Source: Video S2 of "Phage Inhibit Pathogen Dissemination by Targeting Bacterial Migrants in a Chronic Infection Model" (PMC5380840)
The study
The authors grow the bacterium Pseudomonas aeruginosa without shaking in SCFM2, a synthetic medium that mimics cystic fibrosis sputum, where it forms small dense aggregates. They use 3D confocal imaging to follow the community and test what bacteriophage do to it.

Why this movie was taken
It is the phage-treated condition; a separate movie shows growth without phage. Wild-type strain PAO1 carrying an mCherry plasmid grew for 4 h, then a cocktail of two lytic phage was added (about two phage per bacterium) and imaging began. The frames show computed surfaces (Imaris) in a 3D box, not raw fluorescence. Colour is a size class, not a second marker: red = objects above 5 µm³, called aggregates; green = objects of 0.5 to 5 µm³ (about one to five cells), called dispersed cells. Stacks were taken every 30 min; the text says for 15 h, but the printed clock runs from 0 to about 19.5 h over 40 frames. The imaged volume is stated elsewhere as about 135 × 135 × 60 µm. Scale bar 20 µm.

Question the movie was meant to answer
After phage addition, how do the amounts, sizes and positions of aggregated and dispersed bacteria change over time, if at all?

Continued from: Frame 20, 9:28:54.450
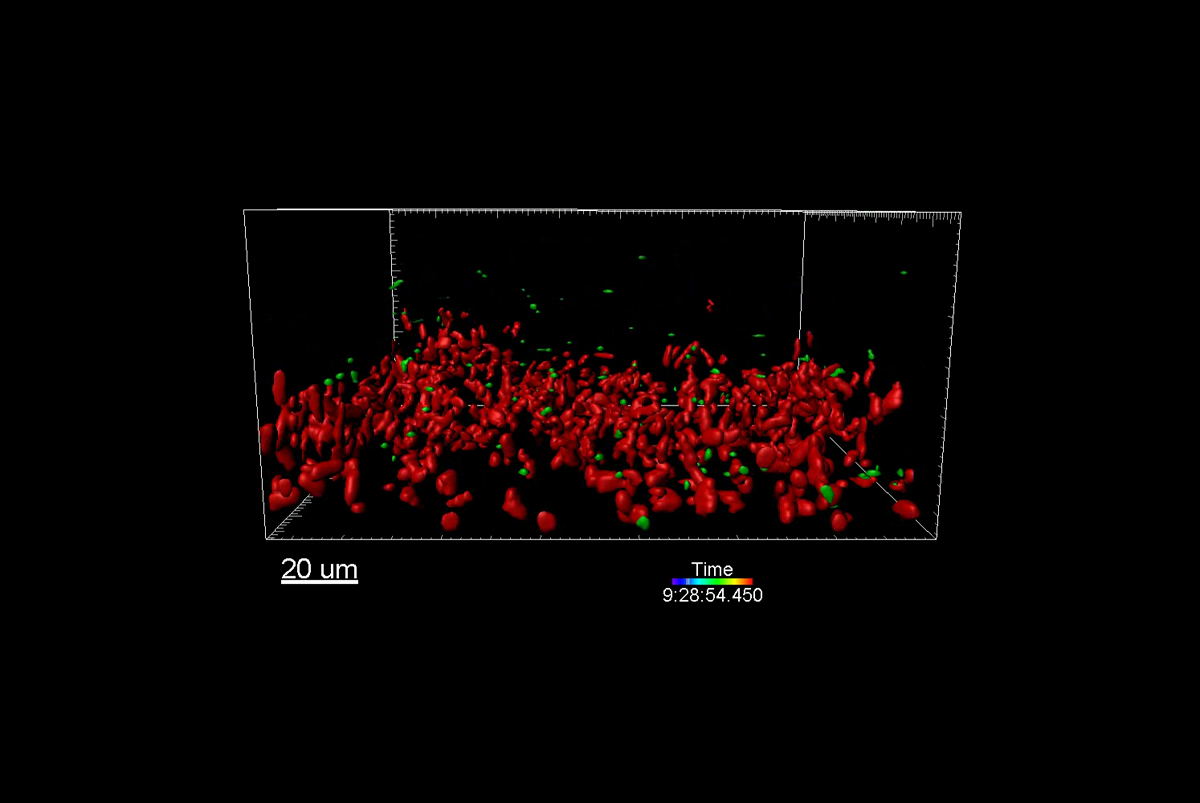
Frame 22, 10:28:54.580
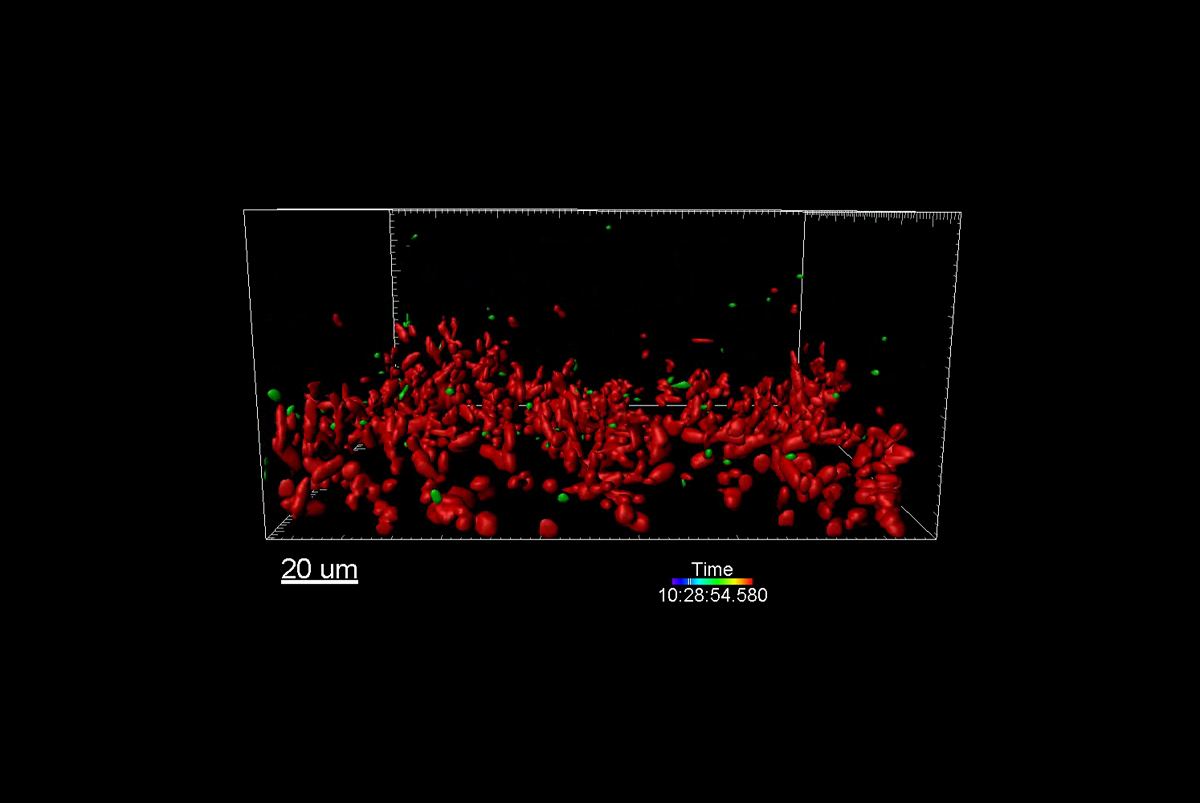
The community is gaining and reshuffling aggregates by transport more than by growth, and phage still do not break it down. Within the first half hour, large aggregates crowd the near right corner of the floor, where only a few aggregates and dispersed cells lay before. One division at most would be expected in that time, so they were probably carried in from beside the volume. By 10.5 h they form a lobed, layered column, whose layering again suggests movement during the stack. The rounded aggregate on the floor near the centre stays put, which argues against a whole-field focus shift.

Elsewhere the band opens gaps right of centre, but neighbouring masses stay dense, so displacement explains this at least as well as lysis. Dispersed cells become fewer, mainly in the second half hour and within the band. Growth past the size cutoff, joining, departure or phage killing could each cause this. A few small aggregates now sit alone in the upper medium, probably lifted from the band or grown from free cells there.

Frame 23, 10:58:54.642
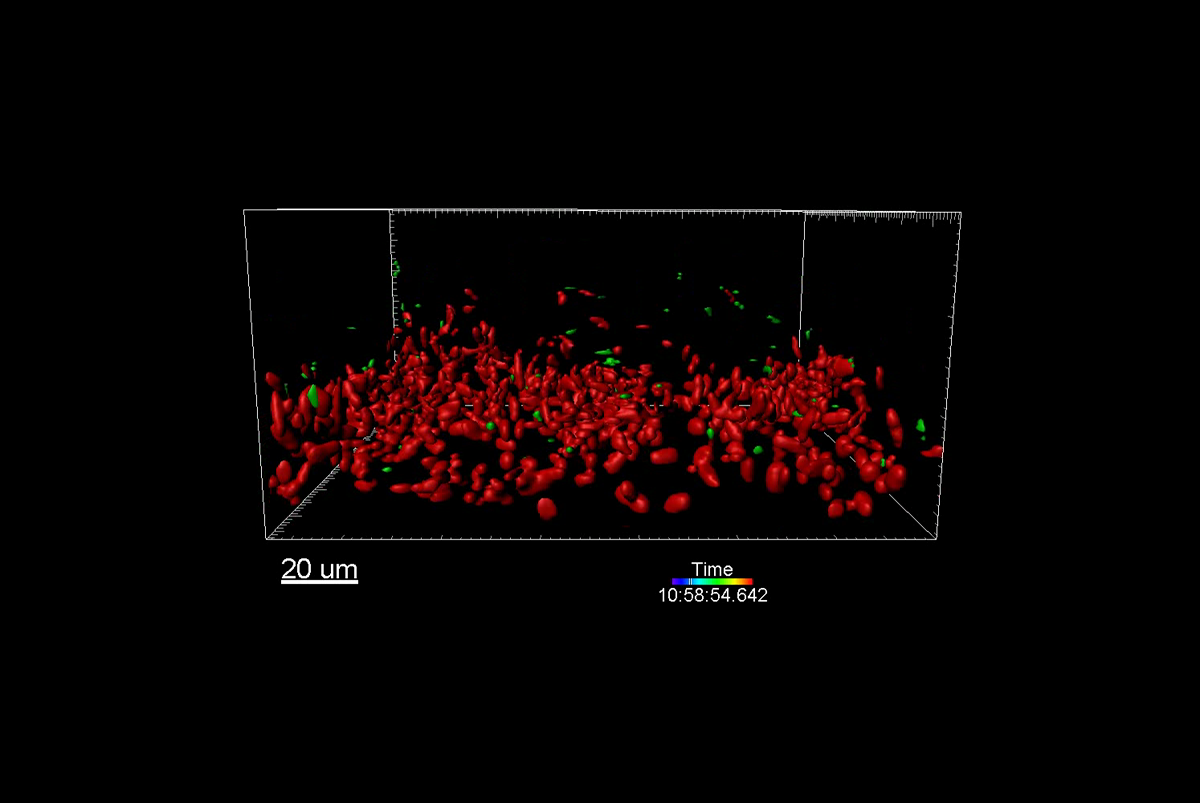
The community appears higher by about 4 µm as a body and keeps its aggregates, so phage still cause no visible collapse. The rounded aggregate near the centre of the base moves up with the paired aggregate beside it, and a strip beneath the whole community empties. The rounded aggregate keeps its sideways position exactly, as an object resting on the dish floor would if the focus changed. A focus change therefore explains this shared lift better than a moving polymer network or lysis at the base.

Local rearrangement adds to the lift: the layered column in the near right corner gives way to separate, rounded aggregates, supporting motion as the source of its layering, while the centre of the band crowds with flattened ones.

Dispersed cells remain few, but more of them now lie along and above the band's upper edge. They could be shed daughters, small fragments or cells drifting upward; several are thin and flat, perhaps smeared by movement during the stack.

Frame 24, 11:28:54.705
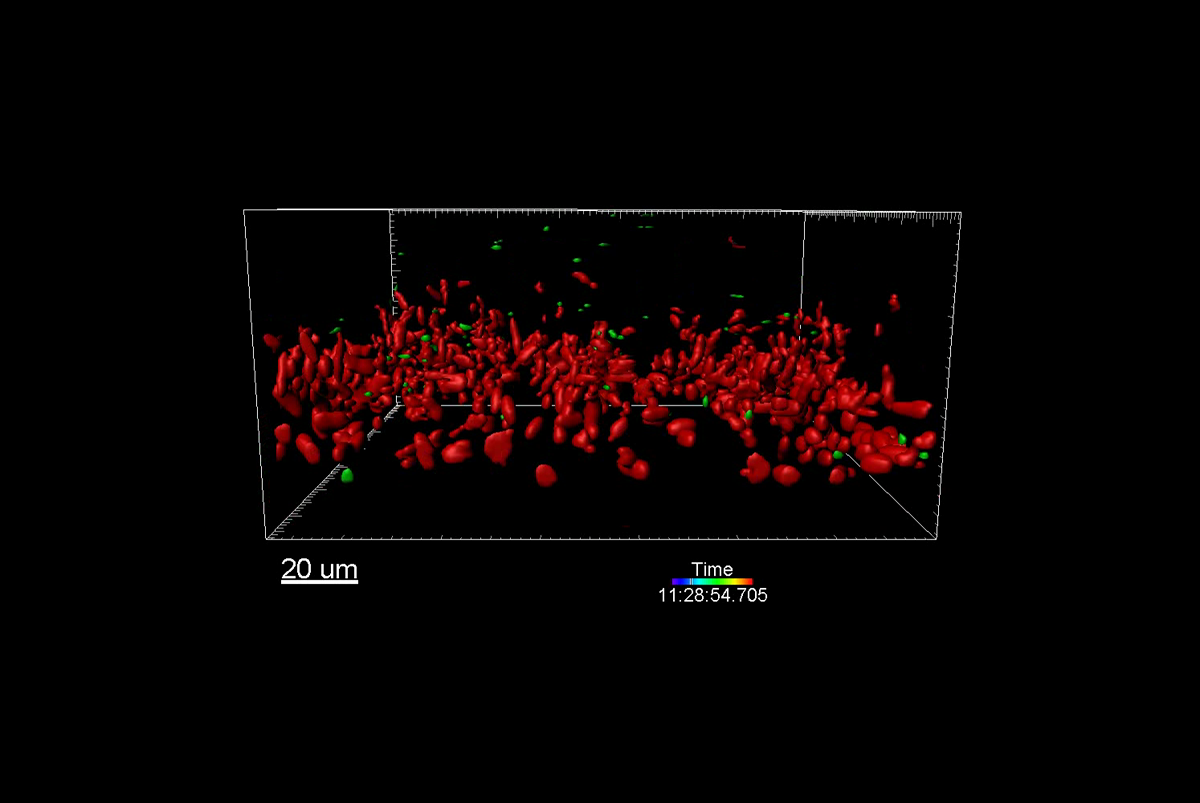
The community appears higher again, this time by roughly 7 µm, without aggregate collapse. The rounded aggregate and its paired neighbour shift together, keeping their shapes, spacing and sideways positions, and the lower edge of the community returns to the height it had during the first 6 h. The untreated culture, filmed on the same clock, also returns near its later resting height in this half hour. Both points indicate a focus change, with the lowest aggregates probably resting on the dish floor. The two landmarks neither swell nor shrink appreciably, so neither rapid growth nor lysis is evident in them.

Local displacement continues. An oval aggregate beside the pair is no longer there, and the lower left-centre thins, while rounded aggregates gather near the right corner. Transport could account for all three, although lysis of the missing oval cannot be excluded. The crowded centre opens into upright aggregates around a flat, layered core, probably distorted by motion during the stack.

Dispersed cells are at their fewest so far, with several scattered high in the medium. The untreated culture is meanwhile releasing or gaining large numbers of dispersed cells, several-fold within the last hour, so a dispersal burst at this stage is missing here. Too little biomass, phage killing of released cells or a different physiological stage could explain that.

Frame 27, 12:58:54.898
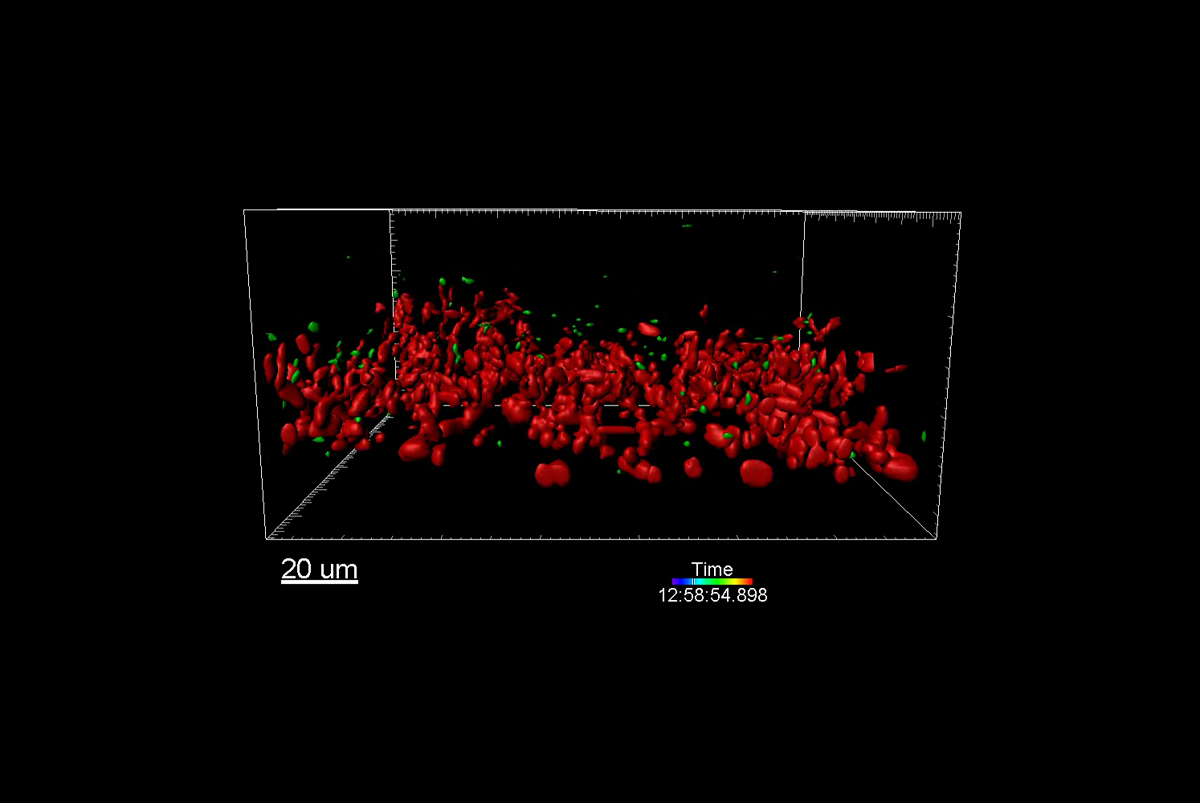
The community first loosens a little and then joins up again over these 90 min, ending about as dense as it began, with no sign of phage-driven collapse. The whole-field shift has stopped: the rounded aggregate and its paired neighbour stay at the same height. A gap opens in the middle of the band by 12.5 h and closes by 13 h, as the right side thickens into a continuous mass. The rounded aggregate gains a second lobe in that last half hour, probably by contact with a neighbour. A rounded aggregate farther right is replaced by one several times larger in the same interval, too fast for division alone, so joining, transport or merged surfaces must contribute. Slower growth may underlie this, but it leaves no clear net gain.

Dispersed cells become more evident by 12 h, many high above the band, then retreat to its upper edge. A tight cluster of tiny objects appears at the rear right at 12.5 h, and small aggregates largely replace it by 13 h. A loosening clump or passing cells could explain it, but its quick replacement argues against lasting dispersal.

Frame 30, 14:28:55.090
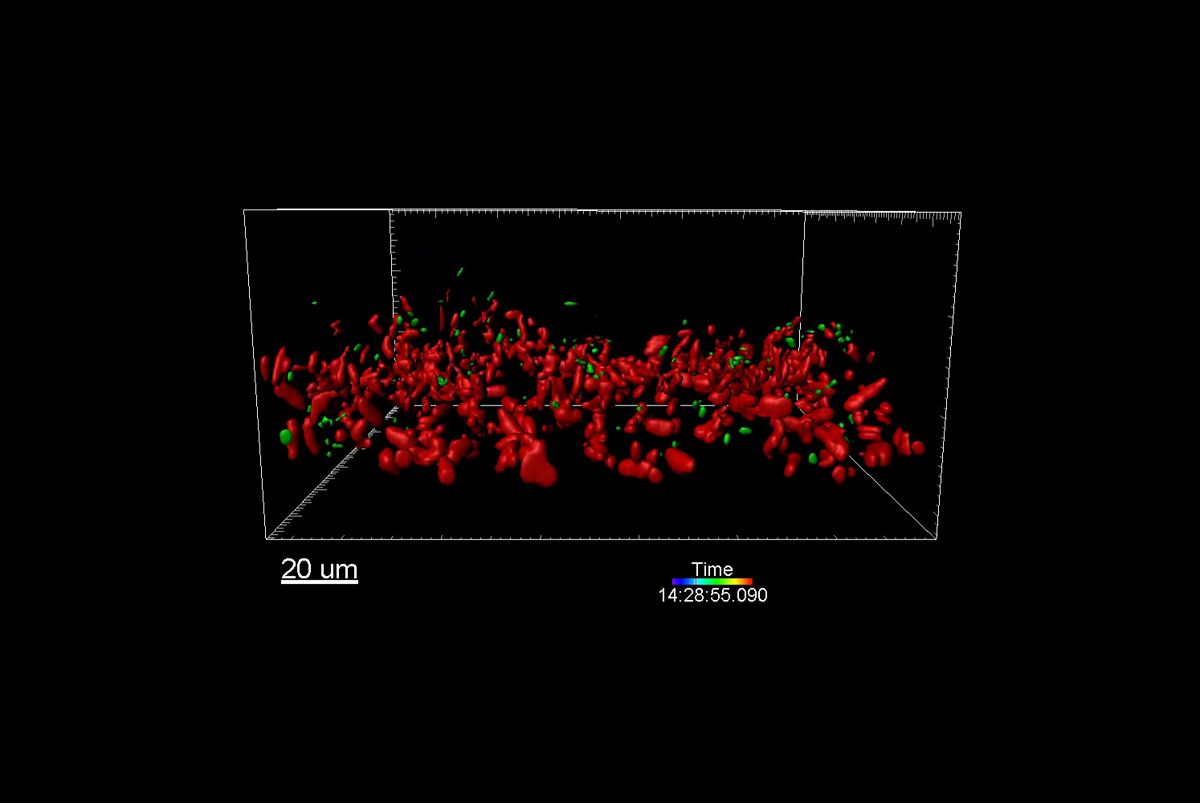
The community loosens over these 90 min into smaller, more separate aggregates, so part of its earlier joining was temporary crowding. The band keeps its bulk to 13.5 h; the joined masses then begin to separate, and both flanks and the tall rear-left part thin most in the last half hour, when a gap also opens left of centre. The lowest aggregates stay at about the same height, so a uniform focus shift cannot explain this.

Dispersed cells become slightly more evident within and along the band, finally clustering at the rear right, while few remain high above it. Shed daughters or fragments of partly lysed aggregates would fit, so a modest phage effect is possible, but flow of the medium could also separate clumps and expose free cells.

Large aggregates persist near the base but change shape or are replaced between stacks. A big lobed one near the centre swells, shrinks and lengthens too quickly for growth, so contact, transport or surface merging must contribute. Wholesale collapse is still absent.

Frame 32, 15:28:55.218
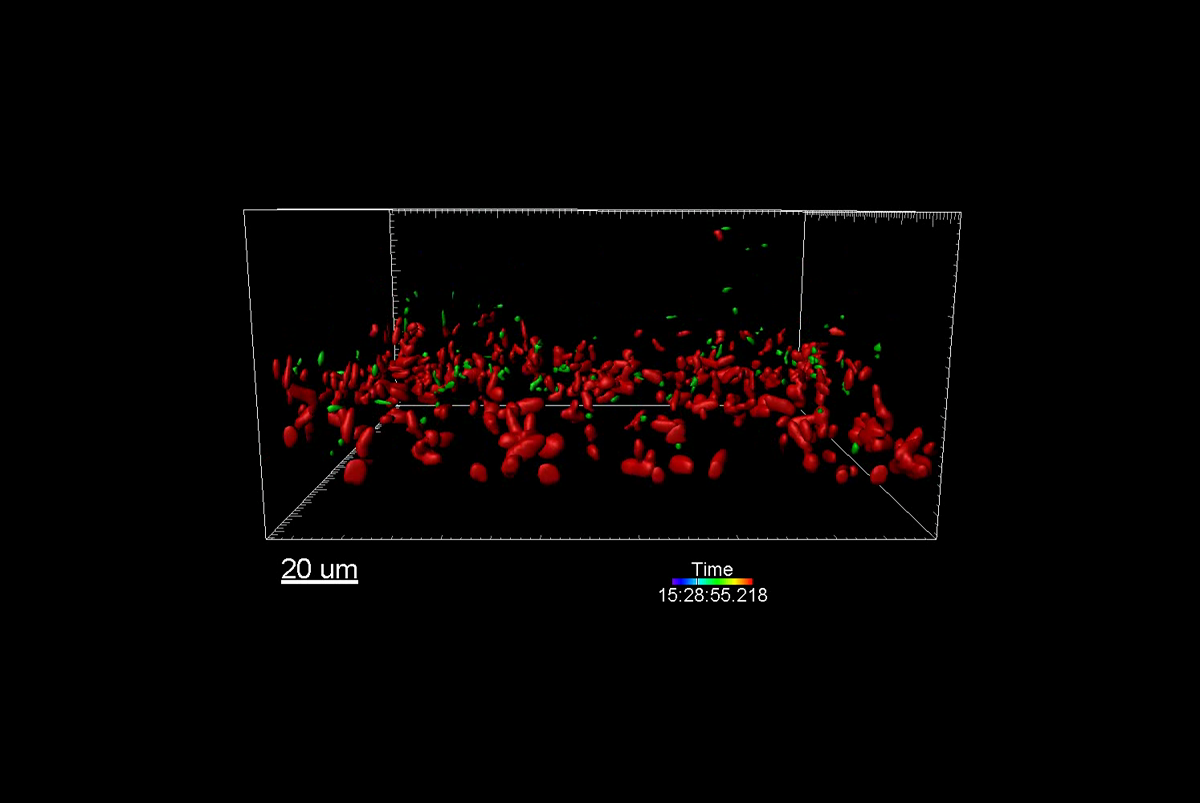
The community keeps loosening, and visible aggregate biomass now clearly declines rather than just rearranging: its projected area falls by about a quarter in the hour, with loss in both half hours. The upper band thins and gaps widen between it and the large aggregates below. This extends the earlier trend, so partial lysis becomes more plausible, although departure from the volume would look similar. The untreated culture is far denser on the same clock and shows no matching decline, so fading mCherry or oxygen shortage caused simply by age or crowding is an unlikely explanation.

Large aggregates are not selectively lost. The paired aggregate near the base holds its place and shape, arguing against a uniform focus shift. The big lobed one near the centre gives way to smaller aggregates within half an hour, then a branching cluster forms there; lobed clumps also gather near the right corner. Such quick exchanges favour transport and contact over growth.

Late in the hour, dispersed cells become more evident within and above the band, and a few rise near the top with one small aggregate. Shedding, drift or swimming could explain this; lasting dispersal is unproven.

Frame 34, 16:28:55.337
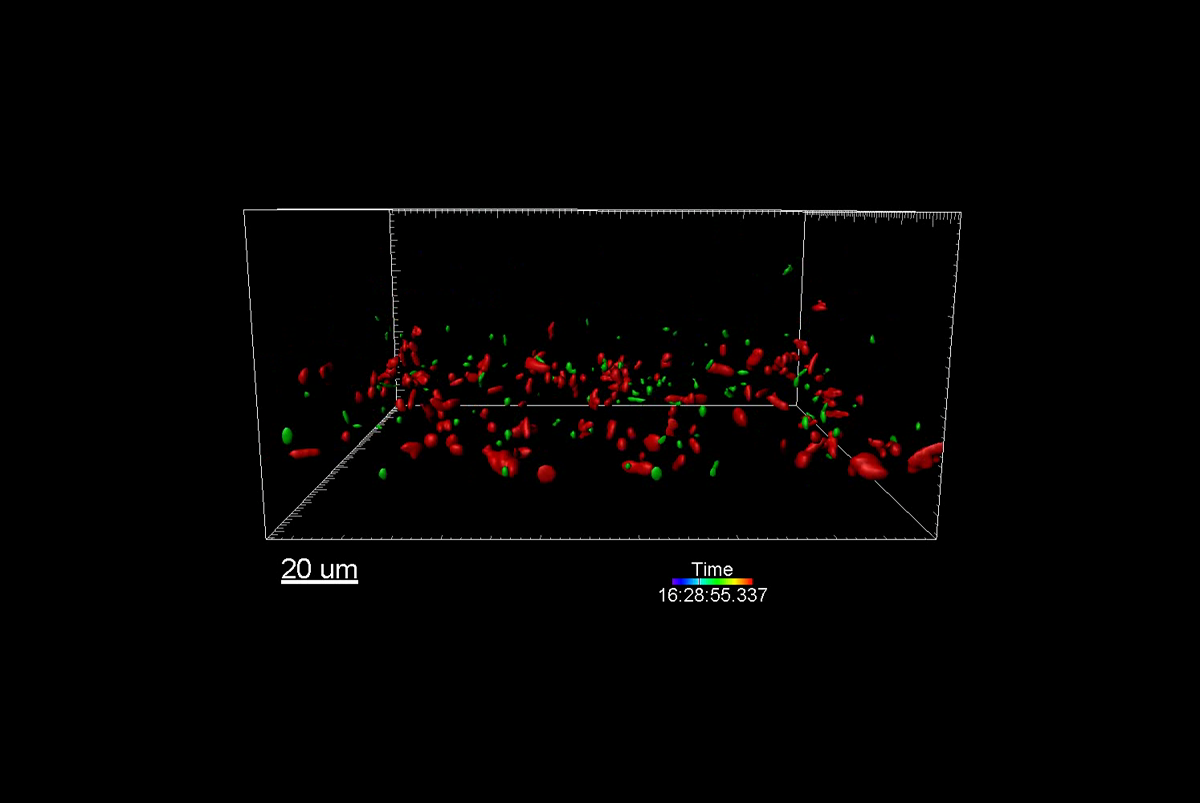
The community is now losing visible aggregate biomass quickly: its projected area falls by more than half in an hour, after the slower decline before. The band thins in both half hours: the centre opens first, then the left flank empties and many large aggregates near the base go. A rounded aggregate near the centre of the base keeps its place and size, so a focus shift does not explain the loss. A few large aggregates also remain in the right corner, though changed in shape.

Dispersed cells stay about as numerous, so they form a larger share of what remains, but they do not increase enough to account for the lost aggregates. Aggregates may be lysing, or shedding cells that phage kill or that leave the volume. Transport of whole aggregates out of view remains possible. The untreated culture stays dense through the same hour, so this is not a decline that ageing alone produces or a loss of detection shared by both films. If lysis contributes, its lateness suggests slow phage spread through clumps rather than one synchronous round.

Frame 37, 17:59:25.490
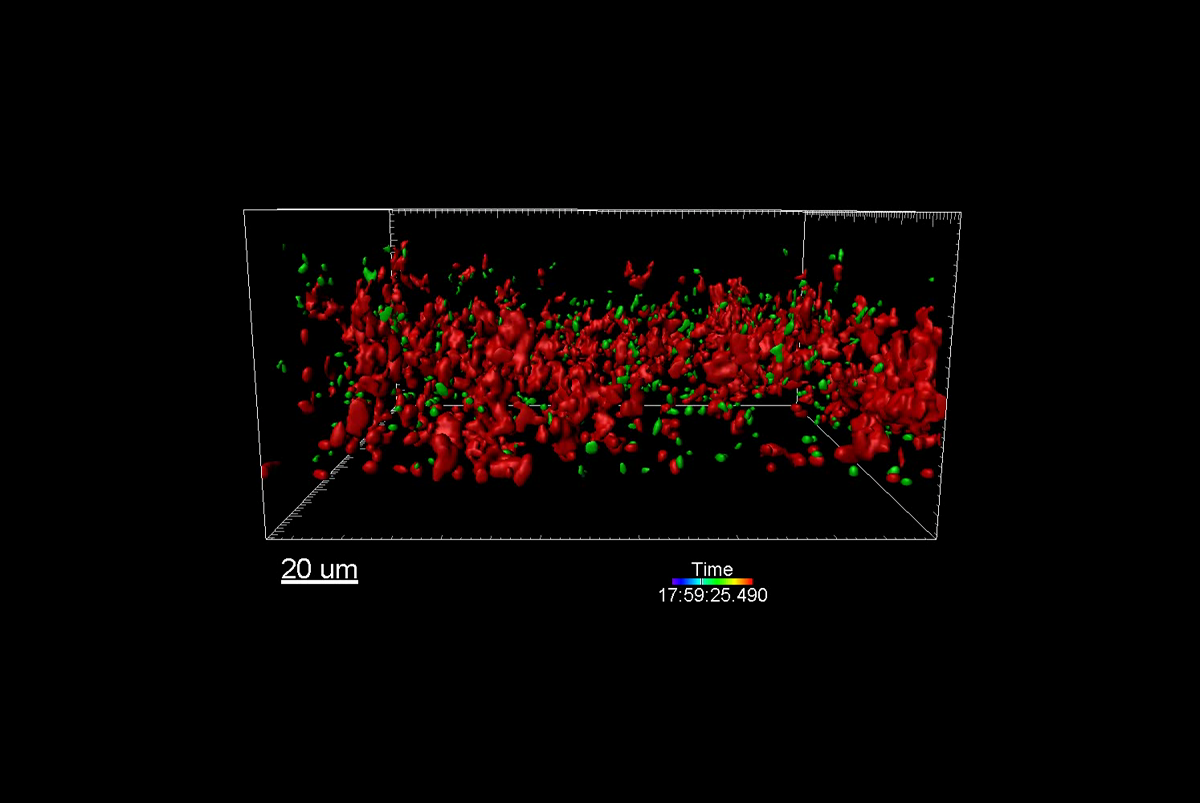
The community stays sparse for another hour, then its visible biomass rebounds about fourfold in 30 min, far too fast for division. To 17 h the aggregates remain scattered, and by 17.5 h dispersed cells are more evident among them. By 18 h aggregates fill a deep band across the volume, joined into large masses at the right and reaching well into the upper medium. Dispersed cells also increase, so aggregates did not simply form by gathering the few free cells present.

Lysed cells cannot return, so a dense part of the community was probably carried in from beside or above the imaged volume. The lower edge has not moved, so focus is not the cause. The clumps lying near the base at 17.5 h are not recognisable at 18 h, and much of the base right of centre stays sparse, which fits moved material better than dim cells brightening in place. The untreated culture shows no jump on the same clock, so a shared imaging change is unlikely, though a different surface threshold for this film cannot be excluded. The rebound does not show that the late thinning was harmless: some aggregates may have lysed while others survived nearby. Resistant regrowth may contribute but cannot explain this jump, and bacteria that still hold mCherry clearly persist near this field.

